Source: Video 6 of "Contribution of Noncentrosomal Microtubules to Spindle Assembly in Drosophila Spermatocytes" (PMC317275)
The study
The authors film live Drosophila primary spermatocytes going through meiosis I by time-lapse confocal microscopy. They compare control cells with two conditions in which the centrosomes stay near the plasma membrane, away from the nuclear region: mutation in the gene abnormal spindle (asp), and transient treatment of wild-type cells with the microtubule-depolymerising drug colcemid.

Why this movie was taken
It is the first of two asp examples in a set on chromosome behaviour, alongside control and colcemid-treated cells. The asp males are asp E3/asp L1 transheterozygotes. The cells express GFP–α-tubulin (microtubules) and His2AvD–YFP (chromosomes), told apart by overlaying two recorded channels. The paper does not state the display colours; in the frames microtubules appear to be yellow-green and chromosomes orange to red. Single panel, 39 frames, no printed clock or scale bar. Most recordings in the study were taken every 15–30 s; the interval for this movie is not given.

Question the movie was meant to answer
How do the chromosomes and microtubules behave during meiosis I in an asp mutant spermatocyte, and to what extent do the chromosomes segregate?

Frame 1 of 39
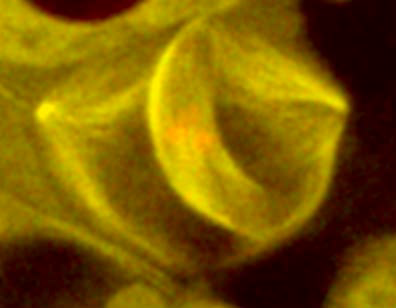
This primary spermatocyte is in meiosis I, when paired homologues, as bivalents, must attach to opposite spindle poles and separate. Normally the two centrosomes move beside the nucleus and, as the envelope becomes permeable, their microtubules capture the chromosomes and form a bipolar spindle. Asp is a microtubule-associated protein needed to focus spindle poles. In this study its loss also leaves the centrosomes near the plasma membrane, so the movie probes whether microtubules not made by centrosomes can organise and segregate chromosomes.

The cell already has strong microtubule arrays, but its centrosomes remain remote. Two bright GFP–tubulin foci, almost certainly the asters, sit on opposite sides of the cell at its edge and send curved bundles inward and along the periphery. Between them lies a crescent-shaped nuclear region, filled with tubulin and outlined by thick microtubules, most densely on its convex side. Tubulin inside suggests that the nuclear barrier has already opened. The rim microtubules may grow from nuclear envelope remnants, though a single frame cannot exclude an origin in the asters. His2AvD–YFP marks chromosomes clustered near the middle of the crescent, in two poorly resolved patches, with no sign of segregation. The crescent's long axis lies across the line joining the asters, so they do not sit at its tips.

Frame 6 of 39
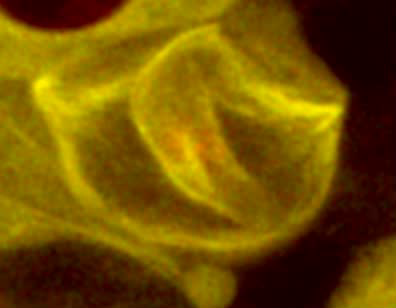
The microtubules inside the nuclear region are now being gathered into bundles, with the asters still parked at the cell edge. What was diffuse tubulin with a heavy convex rim has, over successive frames, resolved into a distinct bundle that starts between the two His2AvD patches and runs to the lower part of the convex rim. Bundle and rim converge there, making a wedge like a half-spindle whose tip holds no visible aster. The upper half shows only weaker fibres, so the array is lopsided.

As the rim thins, its microtubules have probably been pulled inward and bundled by motors and crosslinkers, although some may have depolymerised, or focus may have drifted. That the bundle grows out of the rim side, with no visible link to an aster, strengthens the case for a noncentrosomal origin without proving it.

The chromosomes flank the bundle's inner end, now more clearly as two groups, but they have hardly moved apart. This looks like spindle assembly and perhaps early attachment, not segregation. Meanwhile the asters' own bundles persist outside the nuclear region.

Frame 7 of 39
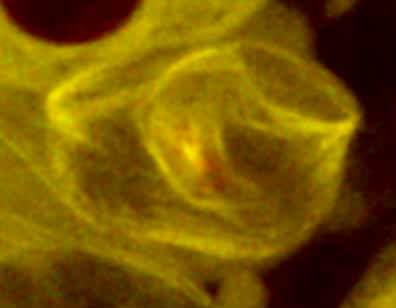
The microtubules among the chromosomes now appear as a short, very bright GFP–tubulin cluster wedged between the two His2AvD groups, instead of a long bundle reaching the convex rim. This could be crosslinking of microtubules beside the bivalents. However, the cell outline, both asters and the peripheral bundles all change in the same single step, including a fibre now arching from one aster along the cell edge. A shift in focal plane or cell position is therefore the simpler explanation, and the bundle may now run partly out of the section. The half-spindle wedge in the last note should be treated as one view of the array, not a settled shape.

The chromosome groups now lie obliquely across the cluster, one toward each end of the nuclear region, but such a small change could be tilt and is not evidence of anaphase. Both asters remain cortical, and the tubulin-rich rim still encloses the chromosomes.

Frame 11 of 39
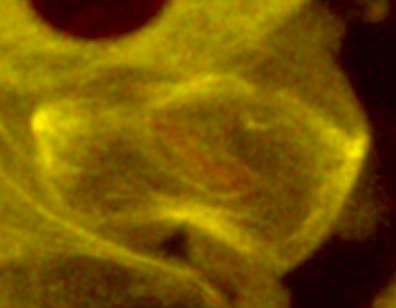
The chromosomes are probably entering anaphase, but along their own oblique axis rather than toward the asters. The gap between the two His2AvD groups roughly doubles between frames 7 and 10, to about three times its early value. They stretch along the bundle that lengthens between them at frames 8–9, then appear as a dim, nearly continuous streak at frame 11. The widening runs over several frames with no comparable jump in the view, which favours real separation, although tilt may add to it. Neither group moves clearly toward an aster; if this array is a spindle built without centrosomes, its poles would lie elsewhere.

Meanwhile the microtubule array opens out and thins. The central bundle fades, and the tubulin-rich rim breaks up into faint fibres alongside the chromosomes. Depolymerisation or redistribution could do this, but loss of the best focal section is likely to contribute, because the His2AvD signal fades too.

The cell has also flattened, and from frame 10 a strong cortical bundle, earlier bowed outward, bends inward over a gap at the cell's lower edge. This timing would suit an early furrow, but pressure between cells could also dent one side.

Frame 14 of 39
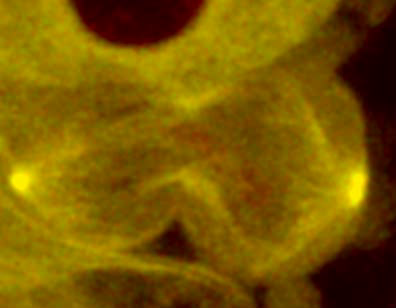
The cell is now in cytokinesis: a cleavage furrow is cutting in from both sides, roughly midway between the two asters. The lower indentation sharpens into a deep V lined by bundled GFP–tubulin, and a matching notch forms on the opposite side. The gap I hesitated to call a furrow at frame 11 was therefore probably its early stage. In other work on these spermatocytes, astral microtubules bundle along the cortex and direct furrowing. The lining bundles and the midway position fit that, suggesting the cortical asters still guide division in this mutant.

The His2AvD streak resolves into two patches along the same oblique axis, but segregation is poorly matched to cleavage. One patch lies between the furrow tips, the other within one future daughter, and neither reaches an aster. Cell exit from metaphase seems likely, though one optical section cannot show every chromosome. Both asters look brighter and more compact, partly perhaps because of an abrupt focus or position change midway through the interval.

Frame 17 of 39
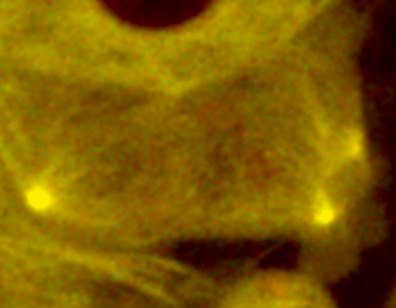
One centrosome has split in two while the furrow disappears from view. The aster on the future daughter that holds the clearer His2AvD patch goes from elongated to bilobed, then resolves into two GFP–tubulin foci, separating fastest between frames 15 and 16 and less afterwards. The centriole pair has probably disengaged; in these spermatocytes centrioles normally separate during anaphase I (PMC8870657), which fits chromosomes already leaving metaphase. The opposite aster still looks single.

The deep V and its lining bundles vanish in a single step at frame 16, leaving a nearly straight cell edge and the shallower opposite notch. Neighbouring cells change abruptly in the same step, so the loss partly reflects a new section, but a regressing furrow would also look like this. Failed cytokinesis with disorganised central spindles is known from other asp males (PMC10047693).

The two faint chromosome groups keep their spacing along the oblique axis in one half. In the new section, a third, diffuse His2AvD haze appears in the opposite half, near the vanished V. It is as strong as either group, so it may be chromatin lying above or below the section, though a neighbour's out-of-focus nucleus is not excluded.

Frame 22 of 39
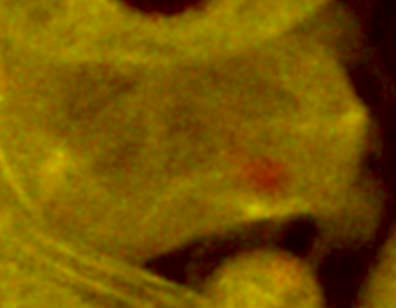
The spermatocyte appears to be leaving meiosis I without a visible furrow, and chromatin may now be shared unequally between its halves. The diffuse His2AvD haze in the opposite half shifts from near mid-cell to beside the opposite aster between frames 16 and 19. It lingers there, moves to the cell's edge by frame 21, and is lost at frame 22. This would fit a chromosome group drawn to that side and then leaving the section, but a faint, defocused object above or below the cell remains possible.

In the other half, the lower chromosome group brightens into a compact patch, while the upper one persists as a faint tail joined to it. Two groups therefore remain linked rather than gathering into one.

The split centrosome keeps separating, so the slowing I described was only temporary. One focus stays at the cell edge while its partner slides along the lower cortex toward mid-cell, nearly doubling their spacing. Cortical motors or microtubule sliding could drive this. The opposite aster becomes diffuse, but a second split is unproven. All the asters weaken while His2AvD brightens, so loss of focus alone is unlikely; reduced nucleation at meiotic exit is plausible.

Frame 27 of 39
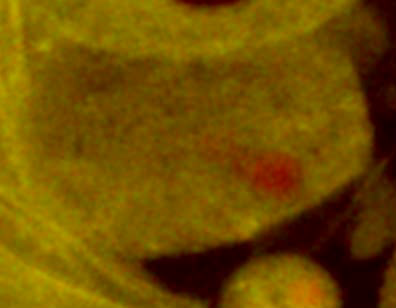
The spermatocyte is completing meiotic exit with most of the chromatin in this section in one mass. The His2AvD patch grows larger, rounder and stronger, and by frame 27 little GFP–tubulin signal overlaps it. This would fit chromatin decondensing inside a re-forming nucleus that excludes tubulin, although no envelope is labelled and a better focal section could contribute.

A faint His2AvD tail still extends from the mass toward the cell's middle, weak at frame 24 and clearer at frames 25–27. It lies where the upper chromosome group lay before, so it is probably that second group, still unseparated, rather than chromatin newly trailing. The haze in the opposite half does not return, so either that chromatin has left the section or it never belonged to this cell.

The asters continue to lose microtubules, as expected when meiotic kinase activity falls. The opposite aster and the outer member of the split pair fade almost completely, while the focus below the chromatin persists as a small cortical point, clearest at frame 26. The angular cell end rounds out, perhaps as astral and cortical tension relaxes, but an abrupt position shift after frame 24 complicates this. No furrow returns.

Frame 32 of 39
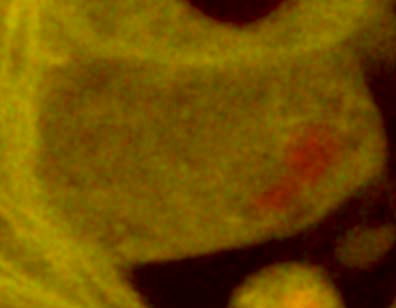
The visible chromatin is now two unequal, connected lobes in the same half of an undivided cell, and the pair is turning. The faint His2AvD tail swings steadily around the main mass, from pointing toward the cell's middle at frame 27 to pointing along the lower cortex by frame 32, a turn of roughly 70°. It strengthens as it goes and by frame 30 is a distinct smaller lobe. The steady swing suggests that both groups move as one body, so the smaller one is probably the second chromosome group carried better into the section. Residual microtubules or cytoplasmic flow could turn it; nothing here reports which.

As both lobes lie on one side of the former furrow, they have not been divided between daughters by orderly anaphase; a lobed nucleus or micronucleus could result.

The larger lobe elongates and shifts toward the rounded cell end, then dims by frame 32, perhaps through continued decondensation, focus change or bleaching. The cortical tubulin spot below the chromatin fades after about frame 30, leaving no obvious aster, consistent with low microtubule nucleation after meiotic exit. No furrow or new spindle forms.

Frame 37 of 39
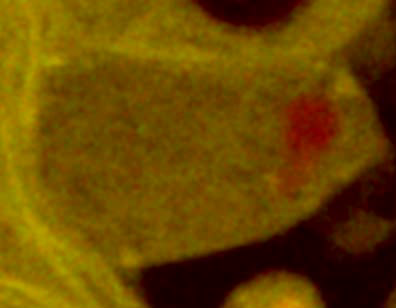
The undivided cell is consolidating its visible chromatin into what looks like one main nucleus with a smaller appendage. The larger His2AvD lobe rounds up, strengthens and moves away from the lower cortex, with little GFP–tubulin over it, as expected if a re-forming envelope excludes tubulin. The smaller lobe weakens into a tail still joined to it, by partial merging, stretching or leaving the section. The larger lobe's recovery means its dimming at frame 32 was probably a focus effect, not bleaching or decondensation.

Weak tubulin spots return: one recurs near the tail's tip from frame 33, another strengthens at the upper corner of the chromatin-containing end from frame 34, and a third appears at the opposite end's lower corner from frame 35. The first two may be the split centrosome pair, so "no obvious aster" was partly a sectioning effect. None has clear radial microtubules, and the corner spots may reflect cortical tubulin as that end becomes angular again. No furrow or second spindle appears.

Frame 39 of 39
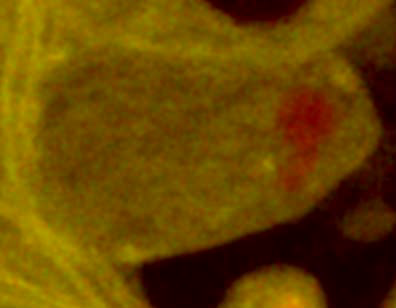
The spermatocyte ends the movie undivided in this section, with no furrow or second spindle, and its visible chromatin remains one lobed mass in one half of the cell. The smaller His2AvD lobe regains signal over frames 38–39 and is again a clear extension of the larger one. Its weakening in the last note was therefore probably sectioning rather than merging, and a bilobed nucleus remains possible.

The tubulin spot beside the tail sharpens and now stands clear of the chromatin, which favours a real centrosome, perhaps one of the split pair. The upper corner spot persists but becomes more diffuse as that cell end rounds again, so it is not simply a product of the angular shape; its identity stays uncertain. Neither rebuilds an obvious aster.

Overall, microtubules assembled around these chromosomes and two groups drew apart, but they ended joined in one half rather than at two poles. The brief His2AvD haze in the opposite half leaves open that some chromosomes went the other way, out of this section.

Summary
In meiosis I, bivalents must attach to opposite poles before the cell divides. Loss of Asp, which helps focus spindle poles, leaves this spermatocyte's asters at the cell edge. At frame 1, GFP–tubulin fills and rims a crescent-shaped nuclear region lying across the line between the asters. By frame 6 a bundle links the chromosomes to one part of the rim, with no aster at its tip, so its microtubules probably arose without centrosomes. From frames 7 to 10–12 the two chromosome groups draw apart along an oblique axis to about three times their early spacing, while the array thins. A furrow cuts in from both sides by frame 14; its deeper side is gone at frame 16, in an abrupt change of section, and the other by frame 18. One aster splits into two foci that keep separating to frame 22. A diffuse His2AvD haze crosses the opposite half at frames 16–21. The asters then weaken while the main chromatin mass brightens and excludes tubulin (frames 22–27), suggesting nuclear re-formation. A smaller lobe stays joined to it, the pair turns (frames 27–32), and the cell ends undivided in this section at frame 39. The frame interval is not given.

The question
The movie answers this partly. Microtubules assemble around the chromosomes and bundle among them (frames 1–9) without asters at the array's ends. The two visible groups separate substantially (frames 7–12), probably as anaphase on a noncentrosomal array, but then hold their spacing and end as joined lobes in one half (frames 30–39), so they are not delivered to two poles. Whether other chromosomes reached the opposite half is unresolved: a faint haze moves beside the opposite aster at frames 16–21, then disappears. Unequal segregation is therefore likelier than none, as in other asp males, which produce frequent aneuploid gametes (PMC10047693). One optical section and one cell cannot settle it.

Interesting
1. A faint His2AvD haze passes from mid-cell to the opposite aster (frames 16–21). It may be a chromosome group segregating out of focus, or a neighbour's nucleus. I am confident of the signal, not of its identity. Test: full z-stacks with a centromere marker to count chromosomes in each half.

2. The furrow begins midway between cortical asters and is then lost (frames 14–18). Asters may suffice to start cleavage, while stable ingression needs central-spindle components: in other spermatocytes, removing centralspindlin lets furrows start and then regress (PMC4029619). Confidence is moderate, as the section shifts at frame 16. Test: image myosin and Pavarotti in 3D, and ablate one aster.

3. The chromatin ends off-centre as two connected lobes, on the side of the split centrosome, after turning together (frames 27–39). They appear to continue the two groups that separated at frames 7–12, so anaphase may have moved them apart without parting them. The lobes are fairly certain; the continuity is likely; what turns them is a guess. Test: label the nuclear envelope and individual chromosomes, and ablate the nearby foci.

